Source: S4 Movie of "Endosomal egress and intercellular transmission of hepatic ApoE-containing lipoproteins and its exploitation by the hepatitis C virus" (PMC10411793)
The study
The authors tag apolipoprotein E (ApoE), a protein of lipoprotein particles made by liver cells, with fluorescent proteins. They use light and electron microscopy to study how it moves through and leaves cells, its relation to CD63, a marker of intraluminal vesicles in late endosomes and of extracellular vesicles, and what hepatitis C virus does with it.

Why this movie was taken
It belongs to a co-culture test with uninfected cells. Donor Huh7-Lunet cells express ApoE-mTurquoise2 (shown green) and CD63-mCherry (red); overlap appears yellow. Recipient Huh7-Lunet cells carry neither tag but express eYFP-CaaX, a marker of cellular membranes (gray). The two were grown together for 16 h, then imaged live by spinning-disk confocal microscopy. One panel shows an area of a recipient cell. Frames are 3.81 s apart, with a printed clock from 0 to 118.11 s. Scale bar 1 µm. Circles and text in the opening frame were added by the authors.

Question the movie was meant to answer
Is any donor-made ApoE or CD63 detectable in the recipient cell, and if so, where is it and how does it behave over time?

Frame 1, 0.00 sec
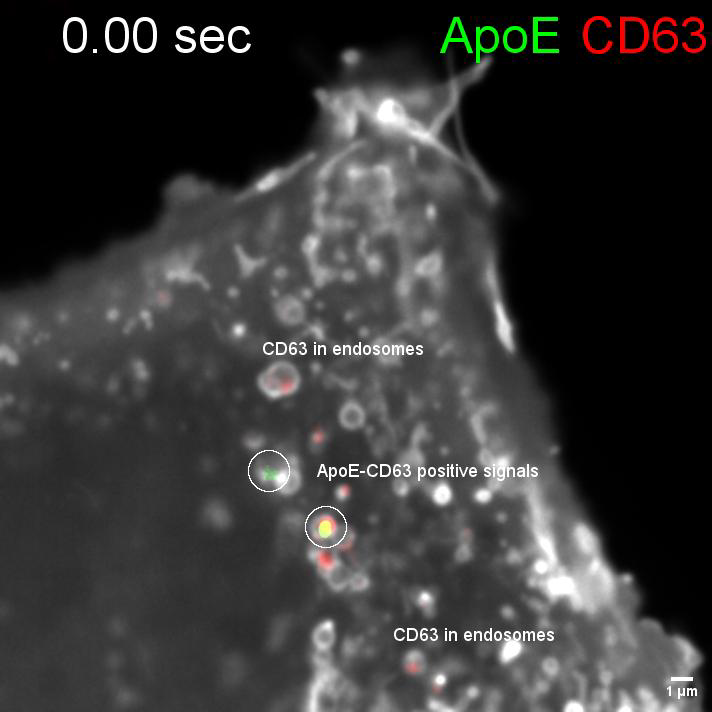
The recipient hepatoma cell already holds donor-made cargo in its endocytic system after 16 h of co-culture. It makes neither tagged protein, so ApoE-mTurquoise2 or CD63-mCherry inside it should have come from a donor. Liver cells secrete ApoE on lipoproteins, while CD63-bearing intraluminal vesicles leave as extracellular vesicles when late endosomes fuse with the plasma membrane. A neighbour can take up either by endocytosis and pass it to its own endosomes. The movie probes whether the two proteins arrive together, and whether they then move as one unit or separate.

The prenylated eYFP-CaaX outlines the cell edge, its thin protrusions and many internal vesicles, some of them rings with a dark lumen. The smooth, vesicle-poor region beside them is probably the nucleus. One bright spot carries both ApoE and CD63 among these vesicles; a second marked spot is fainter and looks mostly ApoE. Other compartments show only CD63. In a ring nearly 2 µm wide, CD63 is confined to one side rather than spread around the rim, which fits a donor vesicle held in the lumen better than CD63 mixed into the limiting membrane. One frame cannot exclude particles lying just above or below the endosomes; shared movement would argue against that.

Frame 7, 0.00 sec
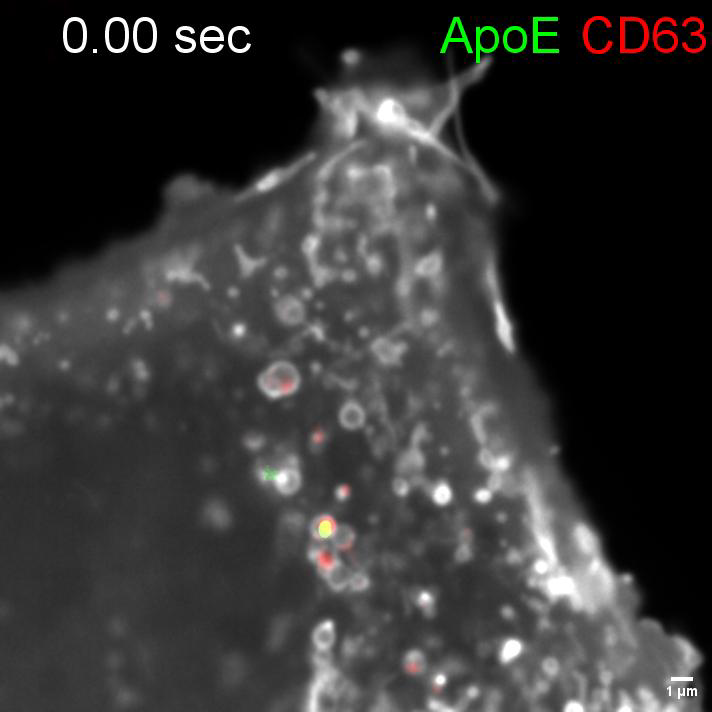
No biological time has passed: the clock still reads 0.00 sec and only the authors' labels are gone, so the recipient cell's donor cargo has not moved or changed.

The unobstructed view does show the host compartments better. The spot with both ApoE and CD63 lies within a membrane-bounded vesicle outlined by eYFP-CaaX, packed against several similar rings, one of which holds a strong CD63 spot without visible ApoE. Clusters like this are typical of late endosomes, which tether and fuse with one another, though no fusion is seen here. CD63 extends slightly past ApoE on one side of the double-positive spot, so the two may share a lumen without sitting on the same particle; a small offset between channels could look the same. The fainter ApoE spot lies beside a ring and a bright vesicle rather than clearly inside either, and its CD63, if any, is too weak to see.

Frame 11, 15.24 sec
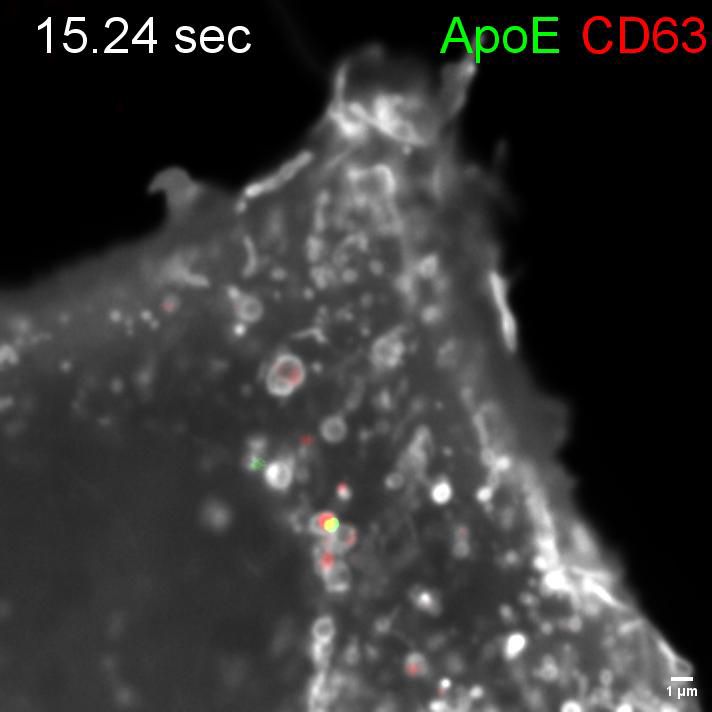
The recipient's endosomes stay mobile while holding their donor cargo, and ApoE and part of the CD63 may be separate bodies in one compartment. The double-positive spot remains in the same perinuclear cluster, but its CD63-rich side changes: CD63 nearly coincides with ApoE at 3.81 s, lies about 0.2 µm tip-ward of it at 11.43 s, and by 15.24 s has swung toward the nuclear side. A constant channel offset would not change direction, which weakens that explanation from my last note, although movement between channel exposures could contribute to shifts this small. Possibly an ApoE particle and CD63 vesicles are jostling in a shared lumen or in touching endosomes.

In the large ring, CD63 wavers between rim and lumen but stays on one side. The faint ApoE spot drifts about 0.75 µm with its neighbouring membranes, so it is probably internalised too. An unlabelled ring moves about 1.3 µm away from the tip by 7.62 s, jumps back a similar distance by 11.43 s, then turns again. Such quick reversals are typical of an endosome pulled by opposing microtubule motors, whereas the cargo-bearing cluster only jiggles, perhaps tethered.

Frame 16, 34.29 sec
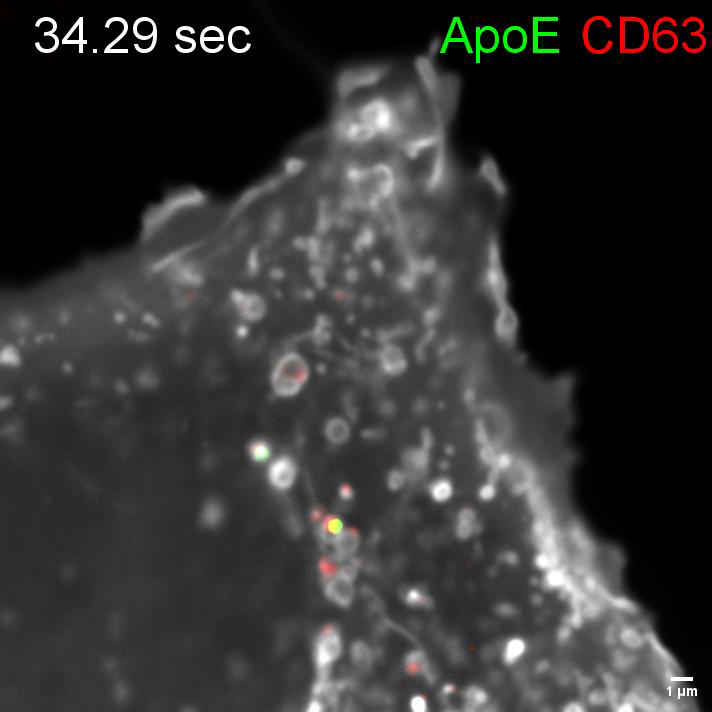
The recipient's perinuclear endosome cluster receives CD63 cargo: a faint CD63 carrier apparently runs into it and stays. The carrier covers about 2 µm toward the cluster between 15.24 and 19.05 s, reaches its nuclear side by 22.86 s, and remains there as a separate spot. That fast, directed run followed by arrest suggests microtubule transport and then tethering, but there is no clear sign of fusion. The carrier is dim, so its identity between frames is an inference. Traffic may also run the other way: dim CD63 dots appear below the cluster's CD63-only compartment at 30.48 s, and by 34.29 s one sits on the bright vesicle stack almost 3 µm from it. Whether it came from that compartment is unresolved.

ApoE and CD63 in the double-positive spot keep shifting without parting. They coincide at 22.86 s, CD63 lies below ApoE at 26.67 and 30.48 s, by up to 0.3 µm, and they overlap again at 34.29 s. This fits separate bodies confined in one lumen or in tethered endosomes, and argues against permanent sorting apart.

The fainter ApoE spot now sits on a compact, bright eYFP-CaaX vesicle after moving alongside it, strengthening the case for uptake. From 30.48 s a trace of CD63 shows on that vesicle's opposite side.

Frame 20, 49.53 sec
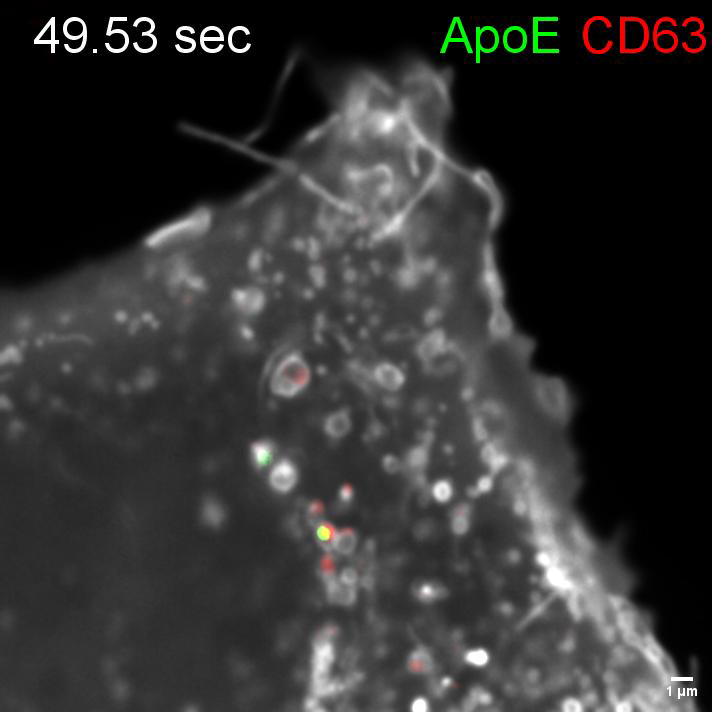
The recipient cell keeps ApoE and CD63 together while their compartment moves. The double-positive spot shifts about 0.6 µm toward the nucleus, whereas the neighbouring ring barely moves, so this is more than drift of the whole cluster. CD63 lies above ApoE at 38.10 s, overlaps it at 41.91 s and is mostly on the side away from the nucleus by 49.53 s. Repeated rearrangement without separation again suggests distinct particles held together, in one lumen or in tethered endosomes. The CD63 carrier that joined the cluster remains a separate spot nearby, favouring docking over fusion so far.

The fainter ApoE spot stays on its bright eYFP-CaaX vesicle but on one side, again consistent with a particle in or against it. CD63 remains off-centre in the large ring.

At the cell's tip, thin protrusions appear over about 10 s, blurred first and then sharp. They probably bent into the focal plane rather than grew; none carries obvious donor cargo.

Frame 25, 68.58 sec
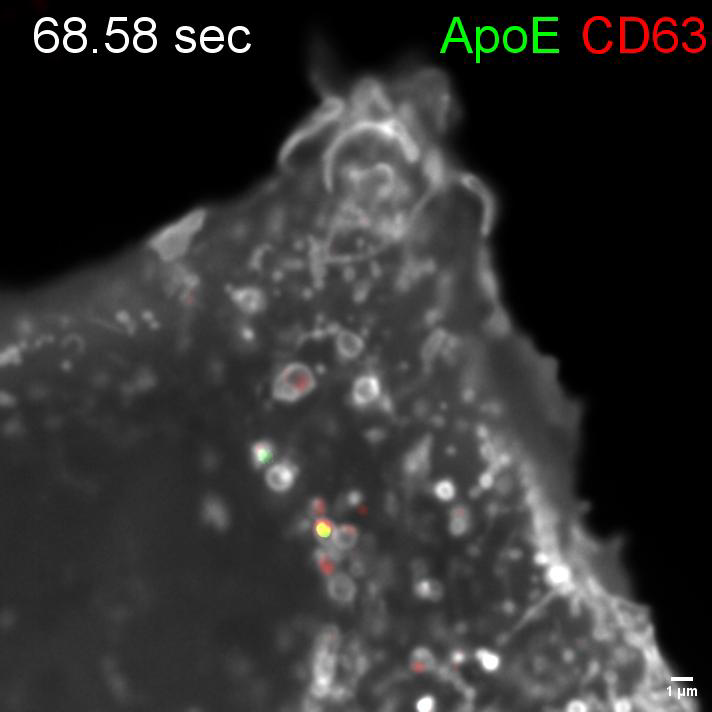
The recipient cell still holds ApoE and CD63 in one unit at the perinuclear cluster. CD63 lies mainly on the tip-facing side of ApoE from 53.34 to 64.77 s, by a nearly constant 0.25 µm, then largely overlaps it at 68.58 s. The steady part of that offset could be imperfect channel alignment, so only its later change suggests rearrangement.

A nearby CD63 spot becomes more mobile. It caps a small eYFP-CaaX vesicle through 60.96 s, lies 0.6 µm away on the tip side at 64.77 s, and is about 0.7 µm away on the opposite side at 68.58 s, while the vesicle itself shifts less than 0.5 µm. Either one vesicle is darting to and fro between channel exposures, or a separate CD63 carrier is moving around it; these frames do not decide. The CD63 carrier that arrived earlier stays put.

Two unlabelled endosomes converge, lie side by side at 57.15 s, then separate to about 2 µm as intact rings, so close contact need not mean fusion. ApoE on its bright vesicle and CD63 in the large ring keep their off-centre positions.

At the tip, protrusions bend and fold back while an edge fold broadens, probably actin-driven ruffling.

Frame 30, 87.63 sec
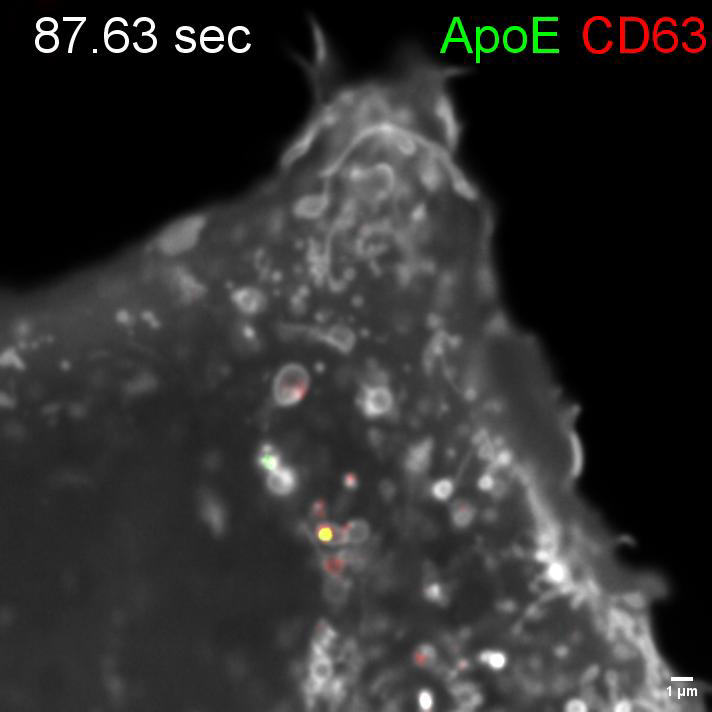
The recipient cell still keeps ApoE and CD63 in one unit. CD63 lies on the tip-facing side of ApoE from 72.39 to 83.82 s, farthest out at 76.20 s (about 0.4 µm), then overlaps it fully at 87.63 s. The compartment moves less than 0.2 µm per frame here, so motion between exposures is unlikely to explain the whole change, and a fixed misalignment would not vary. Distinct bodies in one lumen or in tethered endosomes remain the better explanation.

The mobile CD63 spot is probably one fast-moving vesicle caught at different moments in each channel. It caps its eYFP-CaaX vesicle at 72.39 and 76.20 s; at 80.01 s the membrane has jumped about 0.8 µm tip-ward while CD63 still appears at the old place; CD63 is about 1 µm ahead at 83.82 s, and the two coincide again at 87.63 s.

The vesicle carrying the fainter ApoE now abuts its neighbouring ring, without visible ApoE transfer; its trace of CD63, until then on the far side, appears on the ring-facing side by 87.63 s. In the large ring, an eYFP-CaaX partition marks off a smaller chamber, and CD63 stays on one side of the larger, moving only between lumen and rim. An unlabelled endosome extends a tubule about 2 µm long, possibly for recycling.

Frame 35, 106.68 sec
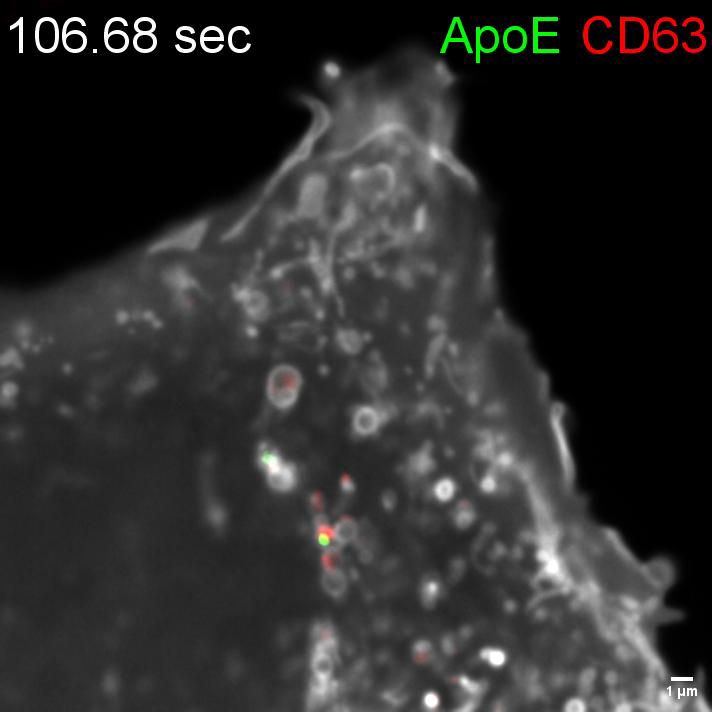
The recipient cell keeps its donor cargo in place while nearby host membranes remodel within seconds. The tubule seen on an unlabelled endosome at 87.63 s shortens and is gone by 106.68 s. By 99.06 s another unlabelled ring seems to have a tubule about 3.4 µm long reaching toward the cell edge. At 102.87 s the ring has moved about 1 µm away from it, and by 106.68 s only a curved fragment remains. A tubule more than 6 µm long also crosses the vesicle-rich region below the tip at 99.06 s, then breaks up or leaves focus. Motor pulling followed by retraction or fission could explain this, as in endosomal recycling elsewhere. No donor cargo is visible in the tubules. A faint eYFP-CaaX tail also runs from the large CD63-bearing ring toward the vesicle carrying the fainter ApoE; it too shows no CD63, and a connection is not resolved.

CD63 returns to the tip-facing side of ApoE by 99.06 s and stays there, still touching it, so the offset recurs without separation. The fainter ApoE remains on its vesicle against the adjoining ring, with no visible transfer. In the large ring, CD63 moves between lumen and rim on the same side, again fitting mobile luminal cargo. A long fold forms beside the tip, probably an actin-driven ruffle.

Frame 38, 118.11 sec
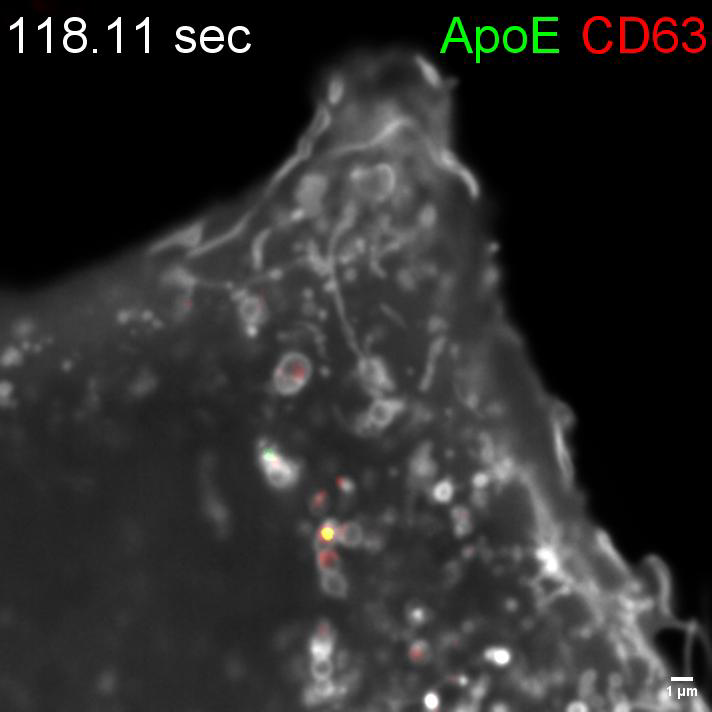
The recipient cell ends the movie with donor ApoE and CD63 still held in one perinuclear unit. CD63 lies about 0.3 µm beside ApoE at 110.49 s, mostly overlaps it at 114.30 s and coincides with it by 118.11 s, when eYFP-CaaX membrane surrounds both. That supports bodies sharing one lumen, although tethered endosomes cannot be excluded. The large ring shifts about 0.6 µm toward the tip and its CD63 travels with it, so this cargo belongs to the ring, inside it or attached to its membrane, rather than lying above or below by chance. The fainter ApoE stays on its vesicle, without visible transfer, and its trace of CD63 remains on the side facing the adjoining ring.

Unlabelled membranes move more. An endosome travels about 1.5 µm away from the tip as a tubule, finally about 4 µm long, stretches behind it, probably under motor pulling. It runs into a dimmer endosome and then against another ring; whether any of them fuse is not resolved. Along the cell's side, edge folds curl outward, probably ruffling.

Over two minutes, the cargo shows retention and rearrangement; recycling, release or degradation is not seen.

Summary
Liver cells secrete ApoE on lipoproteins and release CD63 on extracellular vesicles; neighbours can endocytose both. After 16 h of co-culture, the recipient cell already holds both proteins at 0 s, so uptake itself is not seen.

One compartment near the probable nucleus carries ApoE and CD63 together throughout. CD63 shifts relative to ApoE by up to about 0.4 µm (below it at 30.48 s, tip-ward at 76.20 s) and coincides with it at 22.86, 87.63 and 118.11 s, without parting. Two particles in one lumen, or in tethered endosomes, could do this. A fainter ApoE spot settles on an eYFP-CaaX vesicle by 34.29 s, with a trace of CD63 beside it. In a large, partitioned ring, CD63 stays on one side, moves between rim and lumen, and follows the ring's displacement.

A dim CD63 carrier apparently runs into the cluster by 22.86 s and stops, consistent with motor transport and tethering. Unlabelled endosomes meanwhile travel and extend tubules, especially from 87.63 s, and the cell edge ruffles. Donor cargo is retained, with no visible fusion, release or degradation.

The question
Yes: donor-type ApoE and CD63 are both detectable in the recipient. Only two ApoE spots are visible, in every frame. One shares its place with strong CD63, in or against eYFP-CaaX-bounded vesicles (0, 15.24, 49.53, 87.63, 118.11 s). The second is mostly ApoE, with weak CD63 from 30.48 s; several compartments show only CD63. The double-positive spot jiggles within about 0.5 µm of its start for 118 s, its two signals repeatedly shifting but staying together.

The movie answers presence and behaviour clearly, but location and origin only partly. eYFP-CaaX does not identify endosome type, and one focal plane leaves luminal versus touching cargo uncertain. Donor origin rests on the co-culture design, as no recipient grown without donors is shown; whether the proteins arrived together is unseen.

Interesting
1. ApoE and CD63 shift reversibly without separating. They may sit on distinct particles confined together rather than always on one vesicle: the widest separation, about 0.4 µm at 76.20 s, occurs while the compartment hardly moves. Moderately sure at best. In donor cells of the same study (S1 movie), slow double-positive spots show a fixed channel offset of about 0.15 µm, so the steady 0.25 µm offset at 53-84 s is weak evidence by itself, and exposures at different moments could add to the rest. In Huh7 cells, lipoprotein-derived ApoE was found in EEA1-positive endosomes and not with LAMP-1 after 30 min (PMC3251589), so asking which endosomes keep both is worthwhile. Simultaneous two-camera imaging, endosome markers and correlative electron microscopy would test this.

2. CD63 in the large ring stays a compact patch in the larger of two chambers instead of spreading around the membrane. Donor vesicles may remain intact in the lumen, without back-fusing with the host membrane; a split-luciferase assay found no fusion of CD63 vesicles in HEK293 recipients (PMC13171887). Fairly sure the patch belongs to this ring, less sure it is free in the lumen; unsure about back-fusion, because arrival time is unknown and the signal cannot show that proteins are intact. A pulse-chase with a content-release reporter would help.

3. Endosome tubules several micrometres long form or disappear within seconds (87.63–118.11 s) without visible donor cargo; even the tail on the CD63-bearing large ring shows none. Recycling may remove host membrane while retaining cargo. The tubules are clear; their function is a guess, and dim cargo could be missed. Labelling sorting nexins or Rab proteins, and depolymerising microtubules, would test this.

